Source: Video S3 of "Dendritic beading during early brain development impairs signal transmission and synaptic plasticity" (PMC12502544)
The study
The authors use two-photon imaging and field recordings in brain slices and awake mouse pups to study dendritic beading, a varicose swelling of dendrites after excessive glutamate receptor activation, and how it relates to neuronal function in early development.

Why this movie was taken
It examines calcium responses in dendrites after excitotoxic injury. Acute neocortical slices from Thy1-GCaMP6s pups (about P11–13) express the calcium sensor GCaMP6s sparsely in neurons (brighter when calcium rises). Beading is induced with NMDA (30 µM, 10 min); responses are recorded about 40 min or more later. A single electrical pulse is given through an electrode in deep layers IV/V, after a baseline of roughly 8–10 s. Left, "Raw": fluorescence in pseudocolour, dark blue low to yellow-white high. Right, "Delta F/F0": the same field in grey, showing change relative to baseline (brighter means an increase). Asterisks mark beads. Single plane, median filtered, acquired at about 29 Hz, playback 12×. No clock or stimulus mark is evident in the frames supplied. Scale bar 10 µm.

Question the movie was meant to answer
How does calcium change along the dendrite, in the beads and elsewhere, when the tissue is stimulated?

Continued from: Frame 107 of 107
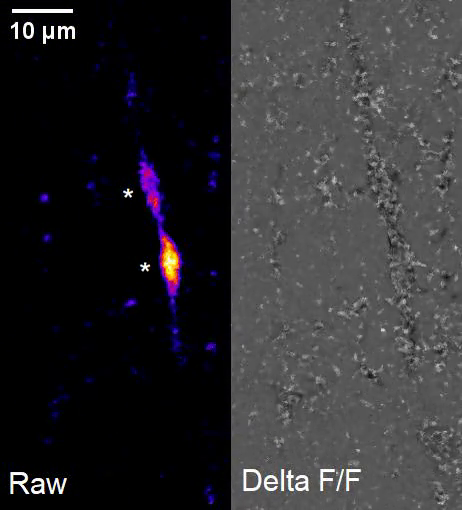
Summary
In a healthy dendrite, synaptic glutamate and back-propagating spikes depolarize the membrane and admit calcium, which pumps, exchangers and buffers then bring down. Here NMDA has left a dendrite with two swellings joined by a thin neck. Times are estimates, assuming the pulse followed the 8–10 s baseline.

Until frame 46 the tissue rested, with strong GCaMP6s in the lower bead, less in the upper one and only flicker in Delta F/F0. At frame 47 calcium rose abruptly across the neuropil, peaking by frame 48, probably because the pulse fired many axons that released glutamate. A neighbouring unbeaded neurite peaked a frame later and kept its gain for longer. The lower bead showed no transient and stood out as a dark silhouette; the upper bead and neck rose modestly for about a second. The neuropil fell to half its peak in roughly a second, the neurite somewhat more slowly, and both were within a few percent of rest by about frame 66. No second rise followed through frame 107, about twelve seconds after onset. The beads did not recover their shape.

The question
The movie answers this partly. Calcium rose around the beaded stretch but not detectably in the lower bead. The upper bead and neck gained about a fifth and two-fifths in displayed raw signal (frames 47–51), but the upper bead's Delta F/F0 gain was less than half that of the tissue around it and faded with it, so overlapping neuropil light could account for it. The thin shafts brightened about as much as the haze around them, so their own calcium can't be judged. Frames 47–48 show the contrast best, frames 50–62 the decay without a delayed bead response, and frames 66–107 the return to rest. Another slice movie of the study, recorded with mannitol, likewise shows beaded dendrites staying dark in Delta F/F0 among responding processes. Failed calcium entry is my likelier reading. The lower bead's high baseline, which shrinks the ratio, or a near-saturated sensor could hide a small rise, and this dendrite has no response recorded before injury. Whether beads stop a signal travelling along the dendrite can't be read here, because the tissue lights up within one frame.

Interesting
First, the two beads differed: the dimmer upper one and the neck gained a little signal, the bright lower one did not. Weak entry that fails further along, saturation in the lower bead, or more neuropil light on the dimmer bead would each do this, and my confidence in any one is low. A red cell fill with volumetric imaging, and a lower-affinity or ratiometric sensor with ionomycin to find the maximum, would separate them.

Second, a responding process lights up just beyond the lower bead and fades at about the pace of the unbeaded neurite. It lies about 1.5 µm to one side of the resting shaft and then diverges to about 3 µm, so it is probably another neurite, or else a healthy side branch; I have moderate confidence that it is not the main shaft. A cell fill would show which, and glutamate uncaging on each segment would test whether narrow shaft responds beside a silent bead.

Third, an unbeaded neurite nearby responded and cleared its calcium within seconds. That it responded is fairly certain; that it is a dendrite, or was spared because it carried fewer NMDA receptors or less calcium load, is a guess. Following identified neurites before and after NMDA, with local NMDA-current measurements, would show whether earlier differences predict beading and silence.

